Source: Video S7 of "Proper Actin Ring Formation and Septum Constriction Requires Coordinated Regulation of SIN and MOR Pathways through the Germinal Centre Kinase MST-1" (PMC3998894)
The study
The authors delete or tag kinases of two signalling networks, called SIN and MOR, and use live imaging and biochemistry to ask what MST-1 does in septation. Septa are the cross walls of a hypha; they are built with a cortical actomyosin ring and leave a pore.

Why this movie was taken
It is one of the movies of actin in the mst-1 deletion strain (Δmst-1), to be compared with a wild-type movie made with the same marker. Lifeact-GFP (green) labels F-actin. Blue is most likely Calcofluor White, which stains cell wall and septa; the related figure legend says so, the movie caption does not. Single panel: a 4D reconstruction of z-stacks, with x, y, z axes at lower right. The printed clock runs from 00:00 to 30:00 over 31 timepoints, about 1 min apart if read as min:s; the caption instead gives scan intervals of 0.5 to 3 s. No scale bar is visible.

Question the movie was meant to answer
Without MST-1, how is F-actin arranged in the hypha, how does it change over time, and how does this relate to the blue-stained wall?

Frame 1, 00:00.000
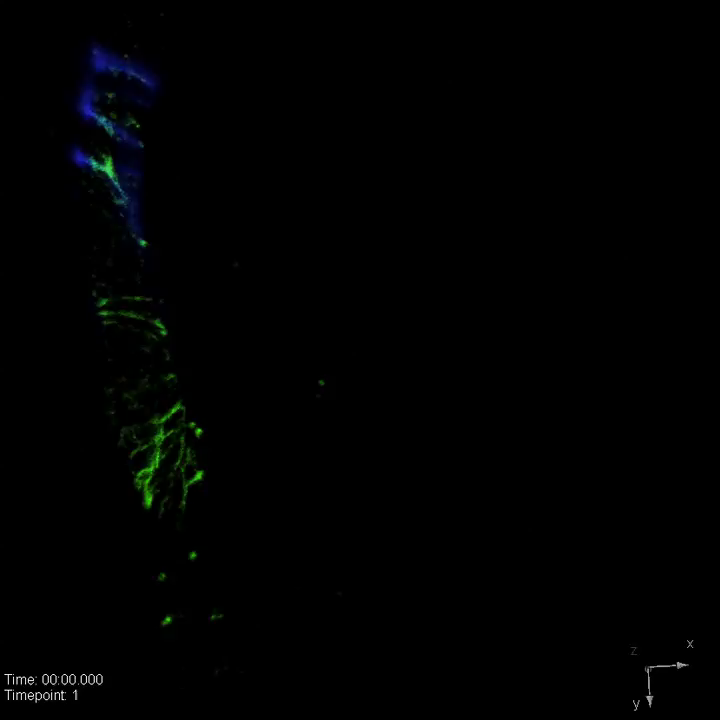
Each compartment of this Neurospora hypha is a multinucleate tube that can be divided by cross walls. In wild type, septation begins when tropomyosin and myosin gather cortical F-actin into a tangle of helical and lengthwise cables. Formin joins as the tangle condenses into one ring, chitin synthase gathers beside it, and ring constriction is coupled to wall ingrowth (PMC4011870), leaving a pore. SIN and MOR kinases help control this; the strain here lacks MST-1, so the movie probes whether actin still resolves into one ring per site.

At the start, the hypha holds several actin arrangements along one short stretch. At one end, Lifeact follows irregular, oblique bands of Calcofluor-stained wall, spaced far more closely than ordinary septa and joined by stain along the side wall, so septal material has probably already been laid down over a broad, poorly focused zone, perhaps as a spiral. Next to it, two or three separate cables run across the hypha in parallel with no clear stain, resembling ring segments that have not merged. Further along, cables form a branched, mostly oblique and lengthwise mesh; this much resembles a normal uncondensed tangle. The isolated spots beyond are probably endocytic actin patches. One frame cannot show whether these are successive stages or separate, stalled assemblies.

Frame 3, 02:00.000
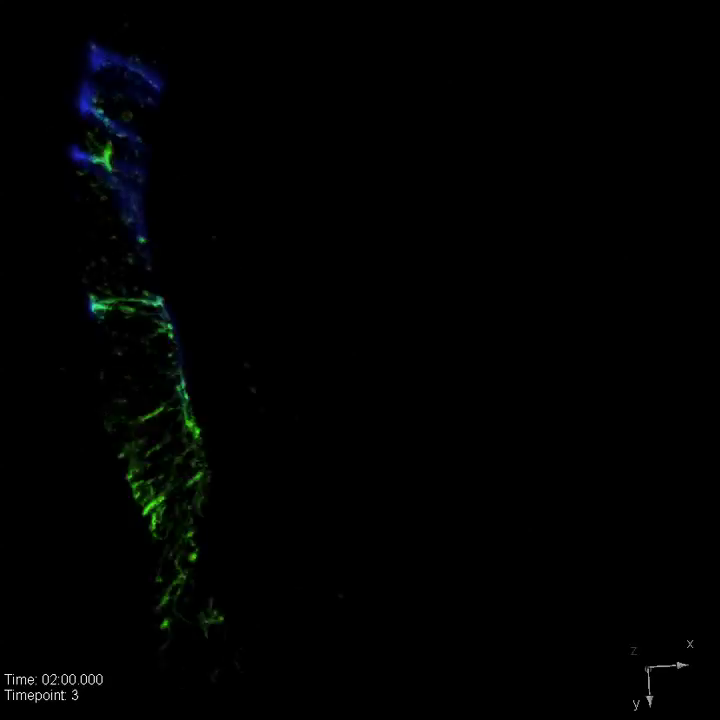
The middle cables are drawing together into a ring-like assembly, and wall synthesis seems to start there almost at once. Within the first minute the separate cables close up into a narrow transverse pair joined at one side wall, and Calcofluor signal appears at that edge, then at the opposite one. This supports the earlier idea of unmerged ring segments, although two strands remain. By the second minute, actin and faint stain also run lengthwise along the side wall from this ring toward the mesh, so wall is probably being laid down along a misoriented cable too. The brightest mesh cables lack stain, which argues against bleed-through.

The mesh has remodelled from long branched cables into shorter oblique ones, and filaments now spread among the spots beyond. Several spots stay put throughout, longer than typical endocytic patches if the clock is min:s, so some may instead be cable-assembly sites. In the older stained zone, one oblique band loses Lifeact while its wall remains.

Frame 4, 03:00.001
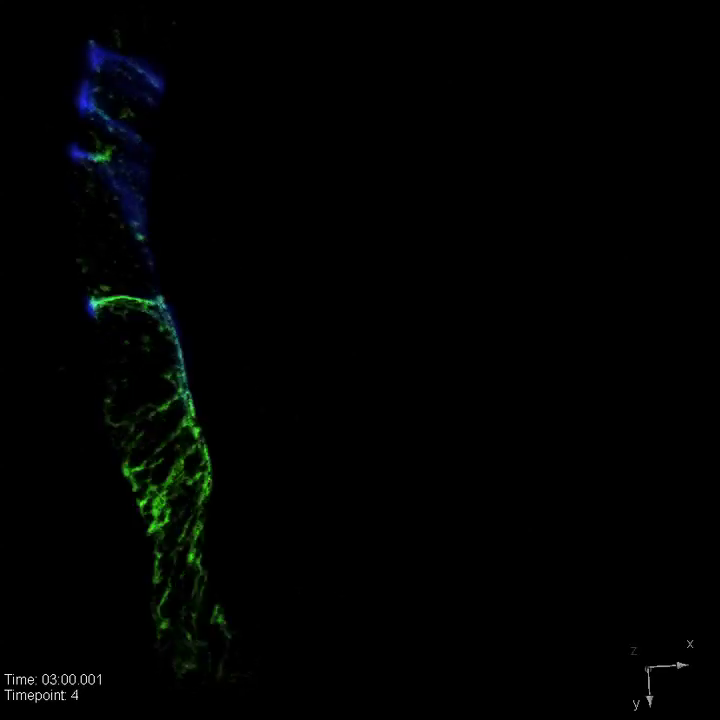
The actin assemblies are becoming continuous, and they are linking up along one side of the hypha. At the septation site, Lifeact strengthens into one bright, bowed strand with a fainter one beneath, converging at the stained edges. The two strands I took for unmerged cables may therefore be the near and far sides of one tilted ring. It still spans the full width, so constriction is not yet evident.

The patchy side-wall actin has filled in as a cable joining this ring to the mesh, with Calcofluor along its ring-proximal part. This strengthens the case that wall synthesis follows misoriented actin. It also fits a companion movie of this mutant, in which the formin BNI-1 spreads from a septum down one side wall.

In the mesh, short bars give way to longer, interconnected oblique cables meeting the side-wall cable, and filaments extend where spots dominated. New polymerisation and myosin-driven bundling probably both contribute. Helical and lengthwise cables are also part of the wild-type tangle (PMC4011870), so the mesh is not abnormal in itself; the more unusual feature is wall being laid along the side link before the tangle has resolved. In the older zone, the branched actin cluster shrinks while its wall persists.

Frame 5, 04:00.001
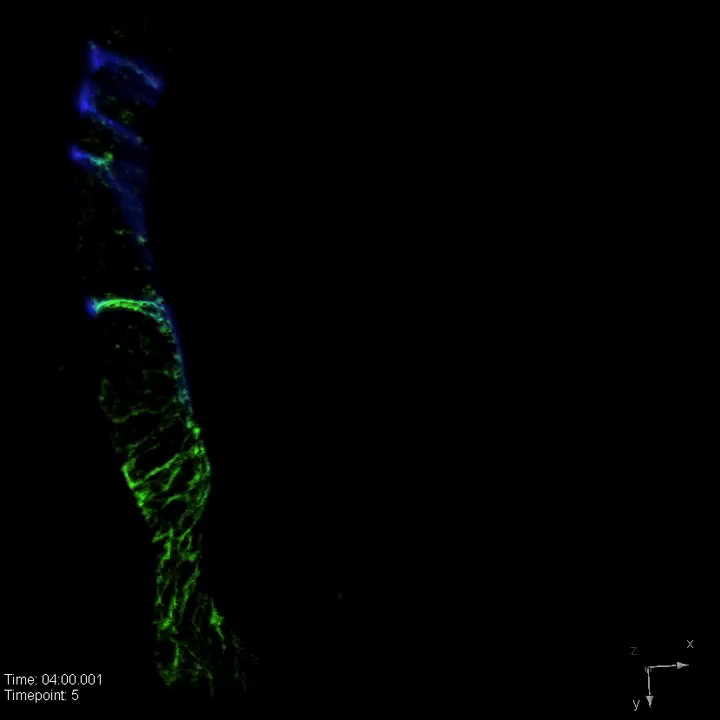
The septal actin is now joined smoothly to the side-wall cable. The Lifeact strand at the septation site has broadened into a bowed, double-stranded band that rounds the corner into the side wall, lying just inside the Calcofluor stain there. The bow could be a tilted ring seen obliquely, wall thickening behind the cable, or a first inward pull; nothing here reports tension. The band still spans the hypha, so closure is not shown.

Along the side wall, Lifeact drops to about half its level of a minute earlier and becomes patchier. The stain beside it is also weaker in this frame, so this dip says little about whether wall outlasts actin there. In the older zone, stained wall does remain where Lifeact has faded.

In the mesh, the dense knot has opened into fewer, better-separated oblique cables anchored along both sides, probably by bundling and sliding of filaments. Longer cables also strengthen toward the far end, so actin assembly is still spreading along the hypha. In wild type such a tangle compacts longitudinally toward one ring (PMC4011870); that compaction is not yet seen here.

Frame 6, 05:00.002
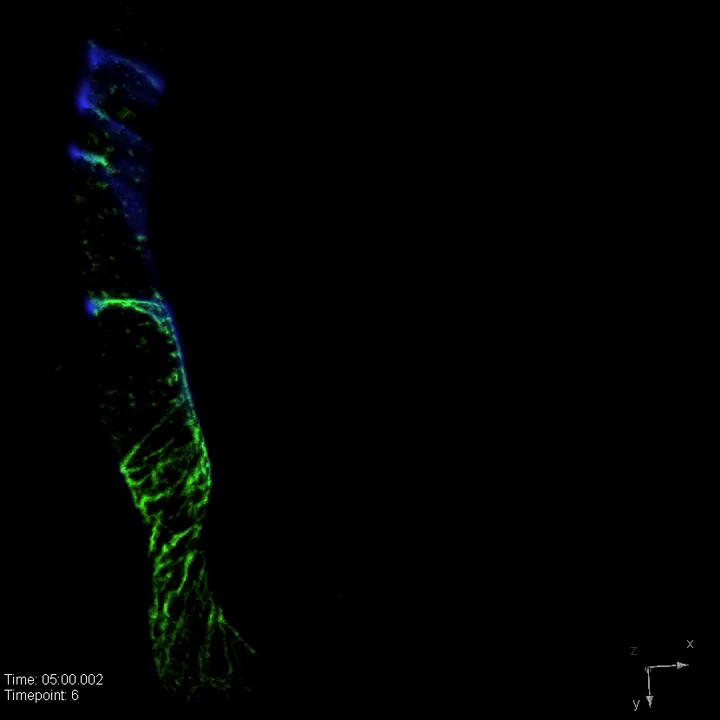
The cortical tangle is reorganising into longer, straighter cables, which are aligned obliquely and have not collapsed into a transverse ring. A straight Lifeact cable now runs from the side-wall cable diagonally to an anchor on the opposite side. The fine loops just ahead of it have given way to scattered spots, so filaments there have probably been disassembled or drawn into the mesh. Further on, kinked bars have become roughly parallel oblique cables, with thin straight ones fanning out at the far end. Bundling by myosin and crosslinkers would explain this. The shared tilt suggests parts of a helical wrap, as in the wild-type tangle (PMC4011870), though one view cannot prove it.

The side-wall cable is again strong and continuous from septum to mesh, and Calcofluor follows its septum-proximal part. At the septation site, the two strands separate where they meet this cable, so the assembly looks forked rather than a closed ring. Lifeact is already weaker beside the edge that stained first, but the band still reaches across nearly the full width, so constriction is not clear.

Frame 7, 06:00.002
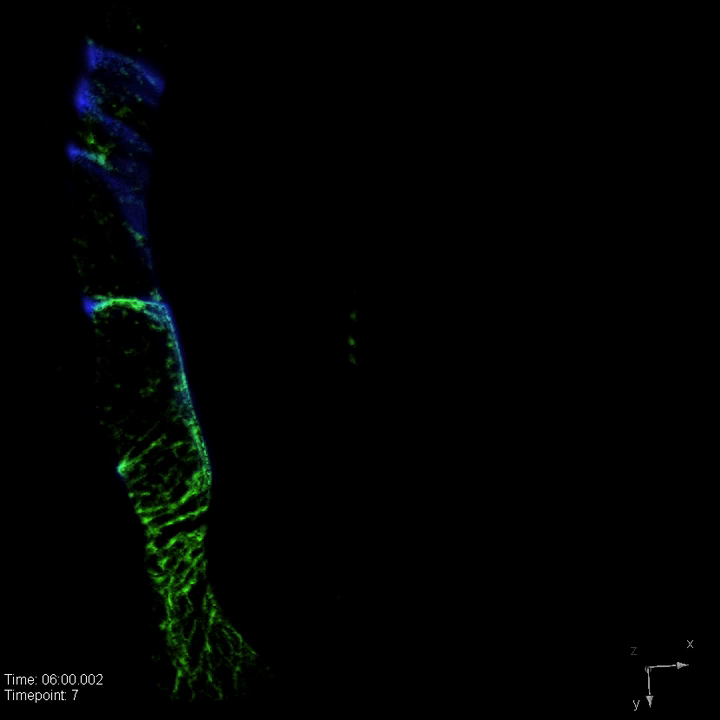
Wall synthesis is spreading from the septation site into the mesh, following actin that has not closed into a ring. Calcofluor now runs along nearly the whole side-wall cable, and a new spot appears across the hypha, at the anchor where oblique cables converge. The earlier septum also showed stain first at its edges, so this is probably a second deposition site, linked to the first along the side wall. The link is one-sided: the opposite margin between the two sites has no detectable stain, so a wall merely looking bright edge-on does not explain it. A helical wrap would fit.

The diagonal cable has partly broken up, although its stained anchor persists. Just beyond it, Lifeact cables have become longer and closer to transverse, showing that the mutant can still align filaments across the hypha, but several lie side by side. Toward the far end, thick cables have given way to a finer, denser network, suggesting continuing turnover. The septal strands have drawn closer mid-span, without clear constriction.

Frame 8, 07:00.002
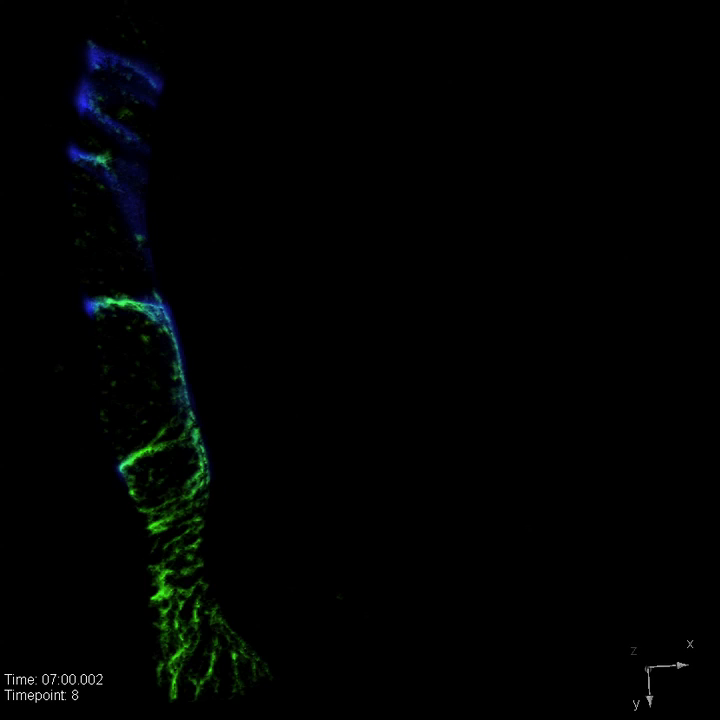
The second site is condensing: cables that converged loosely on the Calcofluor-marked anchor have coalesced into one strong Lifeact cable, which spans the hypha and forks where it nears the side-wall cable. It starts from the same anchor as the earlier diagonal cable, so the anchor is the more persistent feature. The fine filaments just beyond it have largely cleared, so they were probably bundled into the bordering cables, by myosin and crosslinkers, or disassembled.

This shows that the mutant can still compact a tangle within about a minute. The product, however, is tilted and stays joined through the side-wall cable to the first septum, while that cable also curves into oblique strands further on. One continuous helical path fits this better than separate closed rings, though the hidden side is unresolved. Calcofluor persists at the anchor, but not clearly along the new cable, so bundling seems to precede most wall deposition here.

Beyond, the near-transverse cables have partly fragmented, while thicker lengthwise ones appear toward the far end. The first septal band still reaches across about nine tenths of the stained width.

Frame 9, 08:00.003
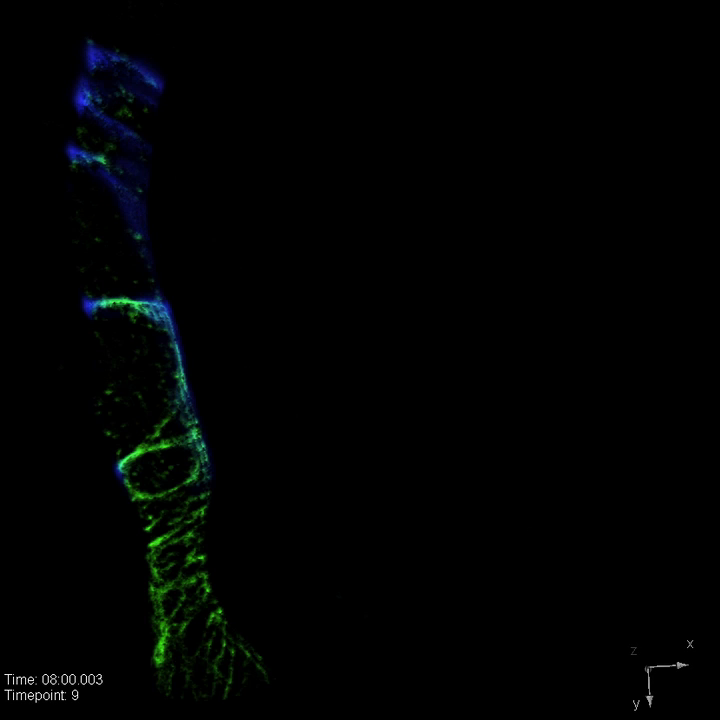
The second site now looks like a smooth actin loop. The loose, frayed strands beyond the strong cable have compacted into a second curved cable, which meets the first at the side-wall cable and, through a short lengthwise stretch, near the Calcofluor-marked anchor. Only scattered spots are left inside. Myosin-driven bundling probably rounded it. It could be the near and far sides of one tilted ring, or two cables lying on the same cortical face; seen in a single timepoint from one side, it does not yet show that the mutant has organised a ring, nor does it exclude a helical path.

The loop is not isolated: an oblique branch and the side-wall cable tie it toward the first septum. Calcofluor strengthens modestly at the anchor and spreads along the opposite margin, but most of the loop lacks stain, again suggesting that actin bundling precedes wall deposition.

Beyond it, short bars have joined into longer parallel oblique cables, and the dense knot has opened into a network, so assembly continues outside the loop. The first septal band shows no clear constriction.

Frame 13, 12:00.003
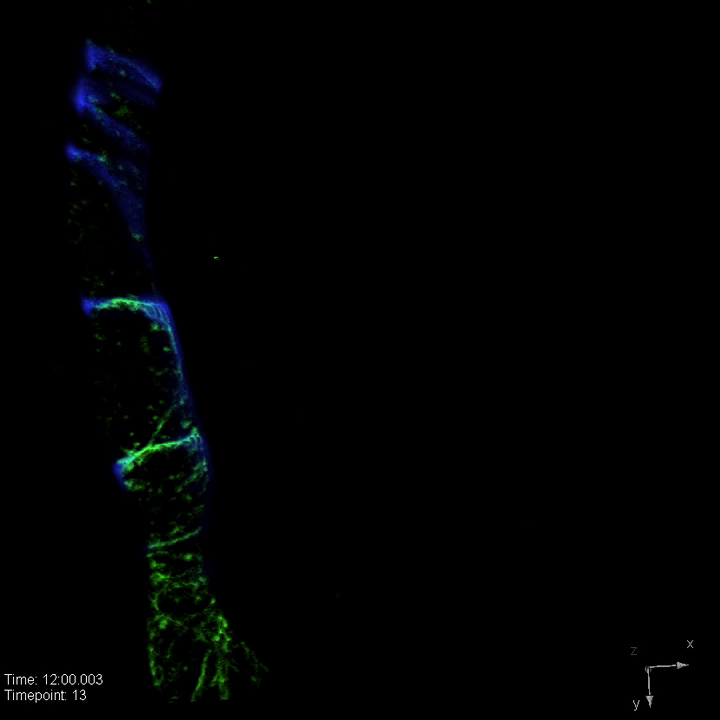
The second site becomes an open arc while the first septal band begins to shorten. The loop's far cable frays within a minute and is reduced to fragments by the next. The near cable survives and sharpens; Calcofluor strengthens at its anchor and now overlaps the cable's ends, so cables coupled to wall synthesis may be stabilised. It keeps its oblique branch and still spans the hypha. Open formin rings occur in a companion movie of this mutant, so losing one side of the loop fits a ring that fails to close up, although two unrelated cables would look similar.

At the first septum, bright Lifeact retreats from the edge that stained first, shrinking from about nine tenths to roughly seven tenths of the stained width. That suggests one-sided constriction, or actin loss at that edge.

Beyond the second site, the mesh clears while its oblique cables gather into two near-transverse bands. In the last minute one breaks up and the other thins to a single tilted cable, with a faint hint of stain there and along the side wall leading to it. This looks like a third site starting, so septation keeps spreading along the hypha. Between the first two sites, side-wall actin thins while its stain remains. The linked, tilted cables again favour a helical path, still unproven.

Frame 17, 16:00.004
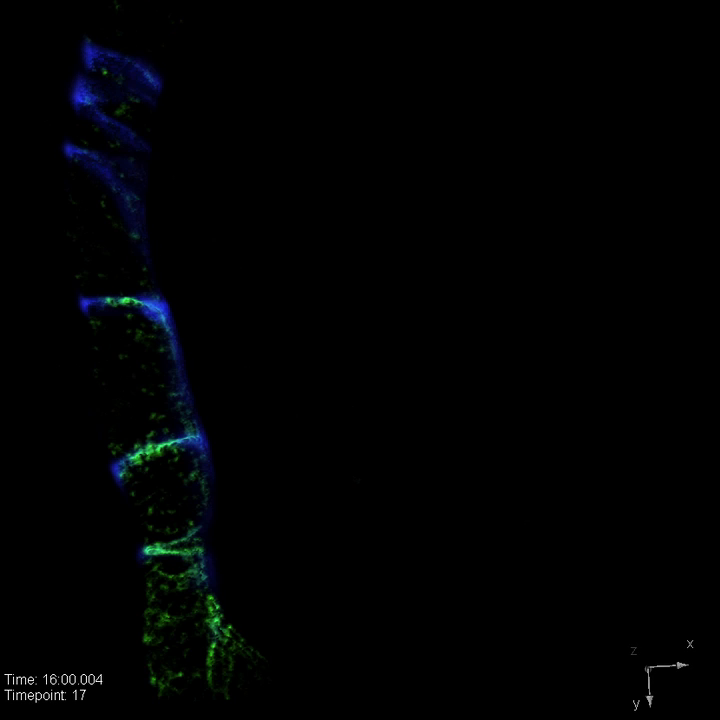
The third site is now established, again as linked strands rather than one closed ring. Beside the existing tilted cable, a short Lifeact stub grows from the same anchor. Scattered mesh fragments then line up across the hypha and fuse over about three minutes into a bright transverse cable, probably by myosin-driven bundling. The two cables form a V, with Calcofluor strengthening at its apex and along the opposite side wall. A continuous wrap seen from one side would look like this, but so would two unmerged cables.

A further assembly appears where the hypha seems to branch: from about 14:00 a straight Lifeact cable runs lengthwise down from the branch base, and by 15:00 to 16:00 its upper end is stained. Wall synthesis has thus started there too.

At the second site, the unstained oblique branch breaks up within two minutes while the stained main cable persists. That cable then becomes ragged and flanked by patches. In wild type, fimbrin patches flank the septum as membrane grows in (PMC4011870), so this may mark ingrowth rather than decay. At the first septum, bright Lifeact has drawn back further from the first-stained edge to about two thirds of the width, while stain thickens at the side-wall edge. This again fits off-centre constriction. Actin along the stained side wall fades.

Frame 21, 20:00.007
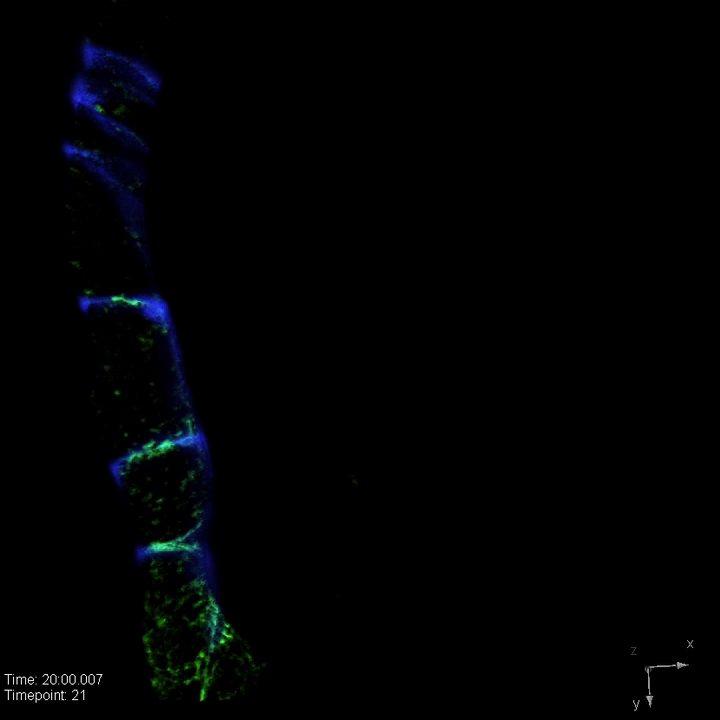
The third site is zipping two strands into one cable while wall grows in beside it, and the first septum is constricting off-centre. The V closes from its Calcofluor-marked anchor, and by 20:00 the strands are joined over most of the hypha's width, forking only near the opposite side wall. Myosin and crosslinkers probably drive this, although two sides of a tilted ring drawing together would look similar. Calcofluor now extends inward past the anchor, and the Lifeact end has pulled back slightly from the margin, a first hint of ingrowth.

At the first septum, bright Lifeact has shortened to a segment spanning a little under half the width, with stained wall on both sides and more of the loss on the side that stained first. Partial, one-sided constriction is the simplest reading, though actin loss at the edges could contribute. The second cable, still ragged and patch-flanked, is also starting to withdraw from its anchor.

Beyond the third site, ladder-like transverse cables form and dissolve within about a minute. Actin persists instead along the side wall and in the lengthwise cable at the apparent branch base, where Calcofluor more than doubles, so wall synthesis follows these stable cables.

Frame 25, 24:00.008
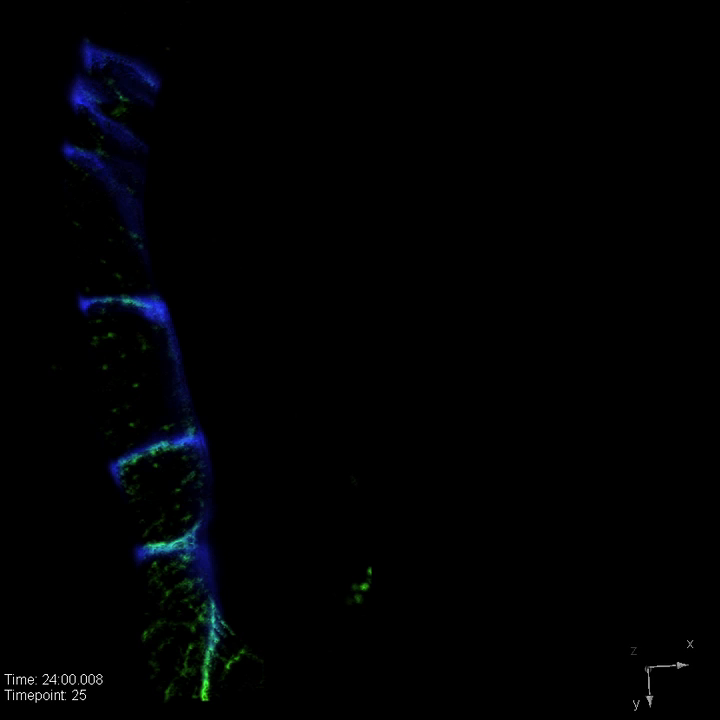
The first two septa continue to constrict off-centre, while a lengthwise cable strengthens at the apparent branch base. At the first septum, the bright Lifeact segment dims and shrinks to about a third of the width, now clearly nearer the linked side wall; only weak signal lines the rest. At the second, bright Lifeact withdraws from the anchor and by 21:00 to 22:00 covers about half the width, lying toward the same side wall, before becoming a thin, uneven layer along stained wall. Companion movies of this mutant show acentric shrinkage of formin rings, so the same process probably acts here, although this side view cannot show the pore.

At the third site, the fork fills in and the lower strand loses its separate identity. The resulting band curves into the side wall toward the second site, so zipping has not produced an isolated ring.

The lengthwise cable frays, then bundles into one strong strand with oblique side strands joining it, while the surrounding mesh thins. Calcofluor increasingly overlaps its upper part. It lies in line with the main hypha's side wall, across the mouth of the apparent branch, so it may be a septum closing off the branch rather than a misoriented cable.

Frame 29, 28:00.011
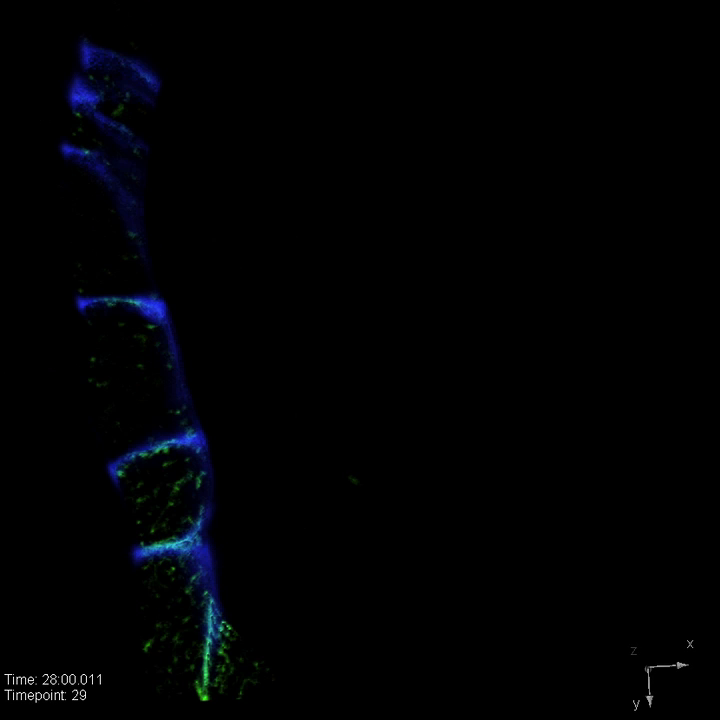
The hypha is shifting from building new cables to laying wall along those it already has. Beyond the third site, the remaining unstained mesh breaks down: an oblique cable joins the branch-base cable at 25:00 but is gone a minute later, and by 27:00 mostly spots and short fragments remain. These are probably endocytic patches and cable remnants, and no fourth transverse band forms. The spread of assembly along the hypha has therefore paused, at least in view.

The lengthwise cable survives, thinner and smoother, with Calcofluor overlapping more of it. Its oblique side strands give way to a cluster of patches. This again fits stabilisation of wall-coupled actin.

At the third site, stain now overlaps most of the Lifeact band, which still curves along the side wall toward the second site. Zipping has thus led to wall growth without separating the site from its neighbour. At the first septum, the bright segment has nearly gone, leaving a small off-centre remnant and weak signal along the wall. The second retains only thin, patchy actin. Their rings have therefore probably finished most of their constriction or disassembled, with the last actin nearer the linked side wall at the first septum.

